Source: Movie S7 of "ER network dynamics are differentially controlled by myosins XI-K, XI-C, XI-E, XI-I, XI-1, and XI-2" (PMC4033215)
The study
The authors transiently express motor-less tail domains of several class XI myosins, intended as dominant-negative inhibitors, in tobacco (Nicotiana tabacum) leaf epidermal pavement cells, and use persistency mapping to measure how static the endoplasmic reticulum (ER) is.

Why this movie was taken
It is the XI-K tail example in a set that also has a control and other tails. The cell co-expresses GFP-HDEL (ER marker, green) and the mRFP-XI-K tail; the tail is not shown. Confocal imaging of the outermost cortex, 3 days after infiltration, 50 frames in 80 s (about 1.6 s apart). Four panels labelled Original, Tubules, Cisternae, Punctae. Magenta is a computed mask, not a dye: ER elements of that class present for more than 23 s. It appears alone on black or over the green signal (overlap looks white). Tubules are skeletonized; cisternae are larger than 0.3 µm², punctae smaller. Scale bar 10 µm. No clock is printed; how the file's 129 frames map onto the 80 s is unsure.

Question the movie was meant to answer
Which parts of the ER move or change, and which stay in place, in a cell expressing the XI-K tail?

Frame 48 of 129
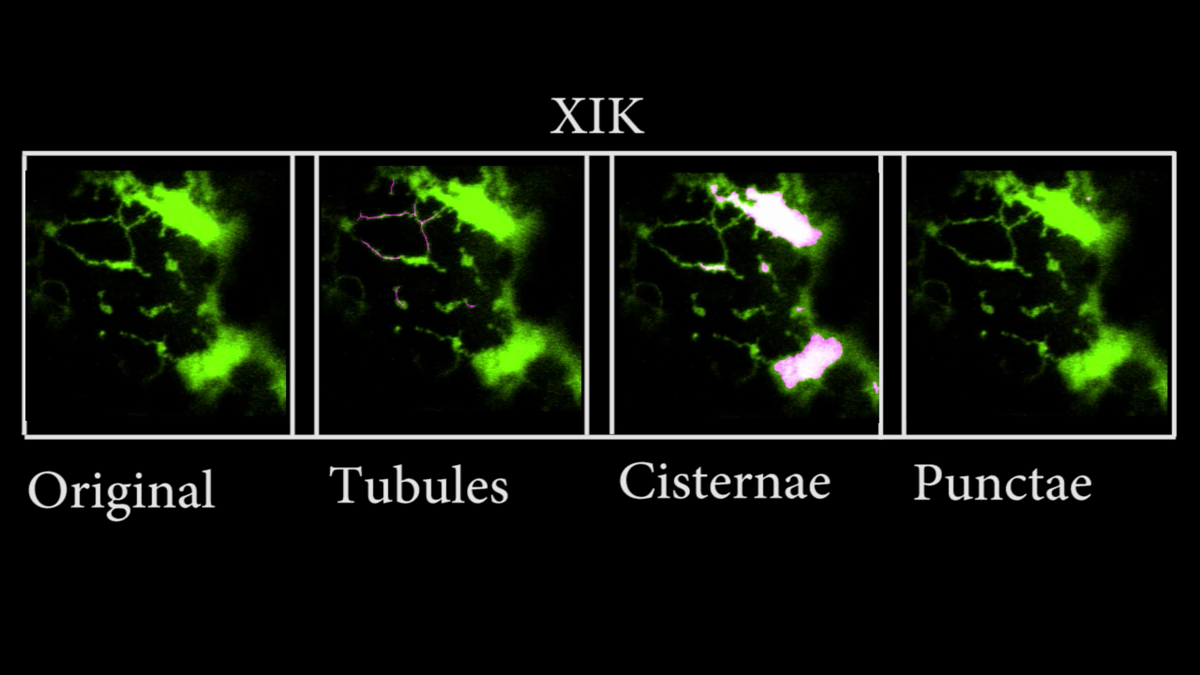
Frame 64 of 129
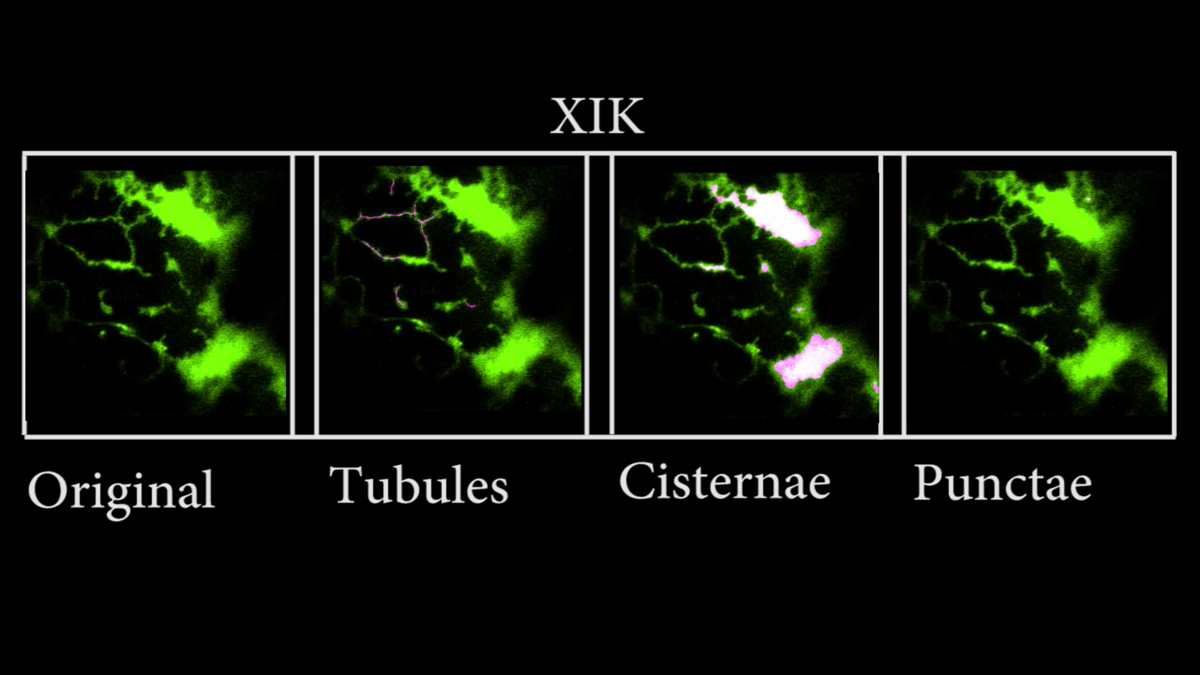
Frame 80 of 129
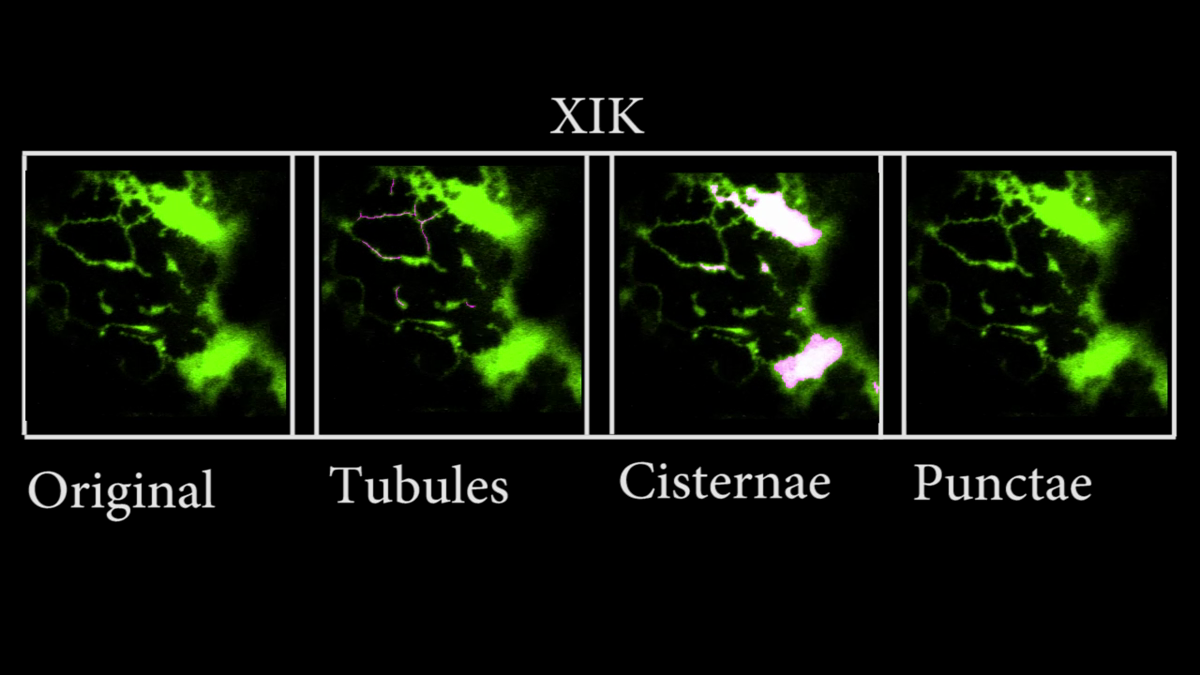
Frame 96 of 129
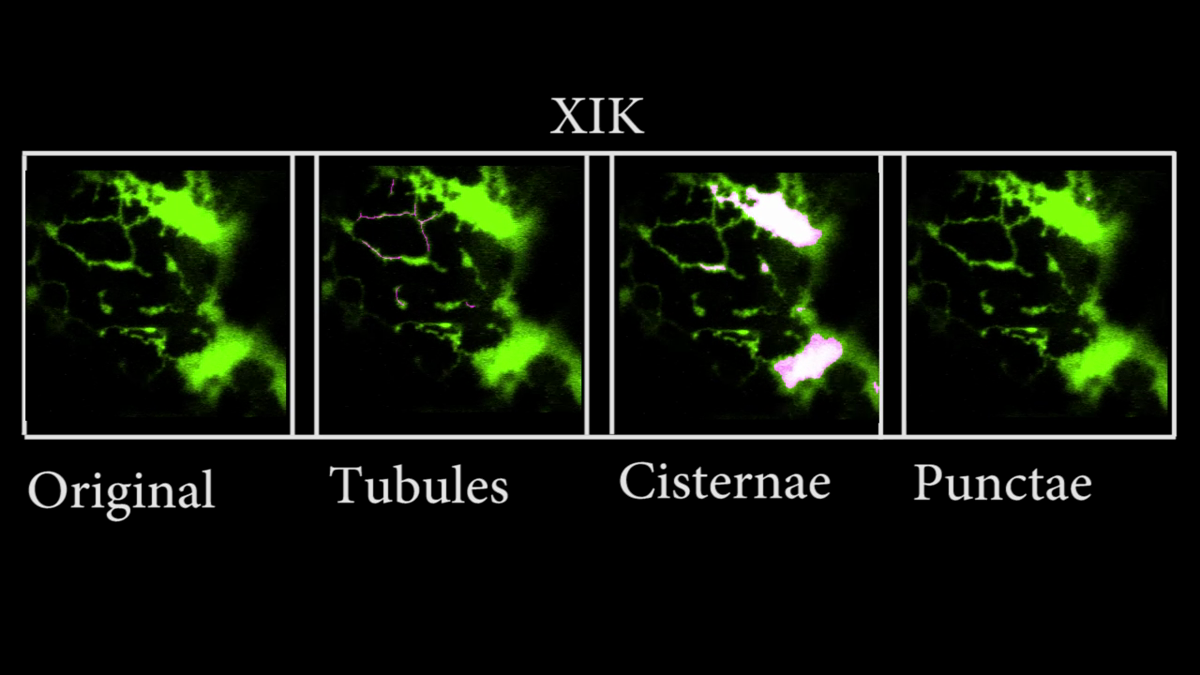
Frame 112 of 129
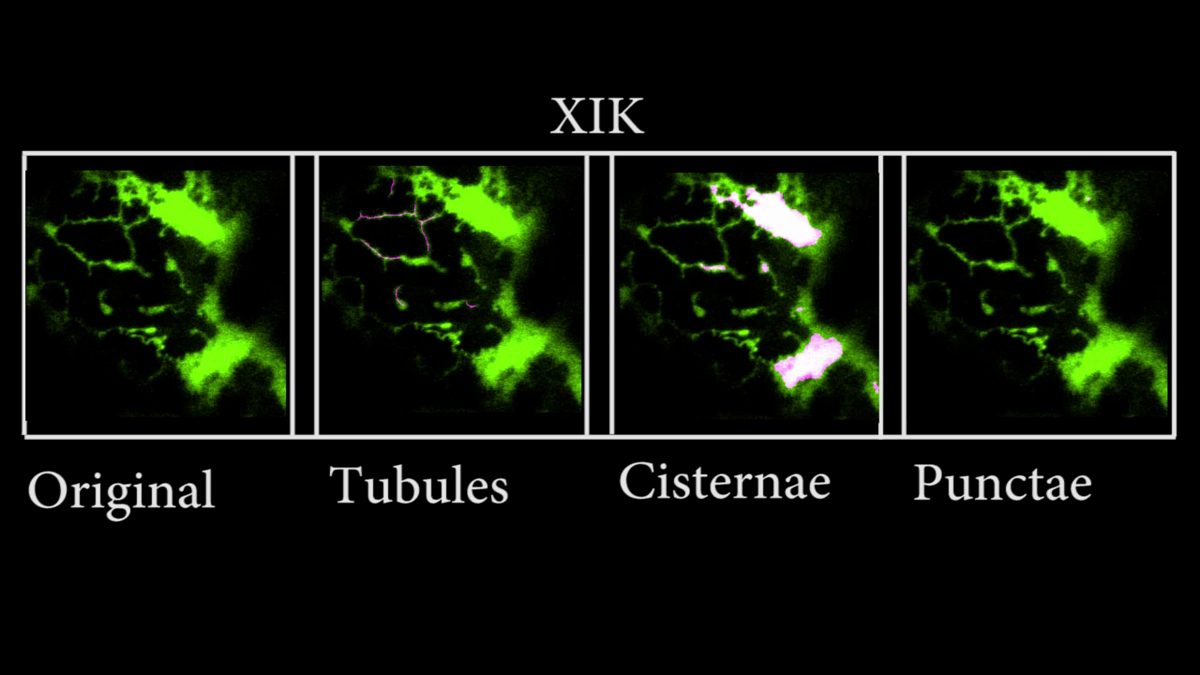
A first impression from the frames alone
A tubule advances with a bright swelling near its tip, and the swelling changes shape as it stalls. Seen: a thin tubule crosses the gap by about frame 55. A bright swelling then forms near its front (59-69), travels toward the lower region, draws out into a spindle (77-80) and looks like a compact bead again by 91-95, when advance has ended. Known: plant ER tubules are pulled mainly by actomyosin, and tubules can widen into small cisternae. Inference: lumen and membrane may be carried faster than the tip can advance, so they pile up behind it, and the bead may be material that cannot drain once pulling lapses. Alternatively, the swelling is cargo-laden ER beside an organelle that a motor is moving, with the tubule trailing behind. A fast burst in an otherwise static, tail-expressing cell could be residual activity of another myosin or microtubule-linked growth.

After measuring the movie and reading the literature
ER tubule advances with a growing bulbous tip
In one leaf cell whose internal membrane network was largely still after a myosin inhibitor was added, one thin membrane tube crossed an empty gap with a bright blob at its front, and the blob grew brighter as the tube advanced and slowed.

What cannot be tested comes first: this is one event in one cell, with one ER lumen marker. There is no motor, actin, organelle or focus control, so cause stays open.

The cell makes the XI-K myosin tail, meant to block ER movement, and most of its ER stands still. One tubule does not. A gap is dark until frame 49; then a thin front leaves dim ER on the left and crosses about 10 µm in 26 s. The front starts at about 1 µm/s; the bead slows to 0.25 µm/s at frames 57-63, quickens to 0.45, and is nearly stopped by 71-75.

The first reader saw this correctly. One correction: the bead is there by frames 53-55 and rides at the tip. Until frame 81 the tip leads the bead peak by at most 1.7 µm, about half a bead length. Only at frames 83-89 does a thinner extension reach ahead. The bead draws out to 2.9 µm and shortens to 1.9 µm at frame 89, losing over a third of its bright area.

Signal at the leading end grows about sixfold over frames 51-75, then is level to 85 and falls by roughly 17% by 91. This does not settle why. About three quarters of the gain comes after the first slowing, as a pile-up would give; yet the quickest gain comes as the bead speeds up again, and tip and bead stay together. The level stretch is itself uncertain: pixels clip from frame 65, while dimmer area, the stalk and the wider region keep brightening.

Overlap with the old strand does not explain the bead at frames 73-83, when they lie apart. Static ER elsewhere is steady, and the upper sheet rises by at most 16% during the gain. Focus could add to the early part.

In five other movies no counterpart was seen, but only 5 of 46 tracker hits were viewed, all moving junctions or sheets. Rarity, or dependence on the XI-K tail, is therefore not shown.

The best reading is residual motor-driven extension of a tubule with a cisterna-like end. The paper reports XI-K movement reduced to about 40% of control, not abolished. Its figures for this cell are a first frame and persistence maps, and others are different fields or averages; none shows the event. The masks leave out the bead, though it rests there about 45 s. The nearest paper opened, a later review by the same group, shows tubule extension, dilation and fusion in a triple myosin mutant. This is a well-resolved, single case of a known kind.

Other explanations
These overlap; probabilities need not sum to 1.
1. ER beside a motor-driven organelle, tubule trailing: for, discrete bead at the tip; against, nothing direct; no organelle marker. 0.35, compatible with the best reading.
2. Reader's pile-up (supply outruns a slowing tip): for, most signal arrives after the tip first slows at f57, and stalk brightens too; against, bead and tip are not separated through f81, signal does not grow in the leading 30 px after f75, and the gain is quickest (f63-69) as the bead speeds up again. Not excluded: 0.25. The added idea that the bead 'cannot drain once pulling lapses' is weakened by the 35-40% bright-area loss and about 17% signal loss at f87-91.
3. Tubule tilting into focus: for, source is dim and rises 8 to 12 at f47-51, optical section 2-3 µm; against, a bounded bead travels about 9 µm, references steady. 0.12 as the whole story, 0.4 as part of the early gain. A z-stack is needed.
4. Overlap with the old strand: can add at f57-67 where they touch; not at f73-83. 0.05 as the whole story.
5. Microtubule-linked growth: early speed seems high; no marker. 0.1.

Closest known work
PMC5216105 (opened), nearest: review from the same group; Figure 2 legend (text read, image not seen) reports tubule branching, end-on fusion and a tubule that 'dilates and becomes partially cisternal' in the xi-k xi-1 xi-2 triple mutant; text says extension persists under latrunculin B. Same: extension, dilation and joining with myosin XI lowered. Left as new: a bright dilation riding at the moving tip in an XI-K-tail tobacco cell, with its timing; one event.
PMC4033215 (opened): source.
PMC7094074 (opened, passages): classifies tobacco ER movement including tubule elongation; no tip bulb in returned passages.
PMC5853952 (opened, passages): nothing matching in returned passages.
PMC11643642: abstract opening only; luminal transport and tubule contraction.
PMC4256883 (Hamada 2014): could not be opened, so its speeds were not compared.

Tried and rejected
First kymograph bands missed the event; redone. First tip threshold was contaminated by the old strand; replaced by a path-aligned one. First tracker failed its positive control and counted borders; rebuilt. My earlier claim that loading precedes slowing was rejected on rechecking: about 75% of the gain follows the first slowing. My earlier 'old-strand reference' label was wrong: that region is static ER elsewhere; the true old strand was measured in a check. Overlap as the whole cause rejected for f73-83. Half-max path sum falls from 26-27k to about 17k after f89, against calling the load constant.

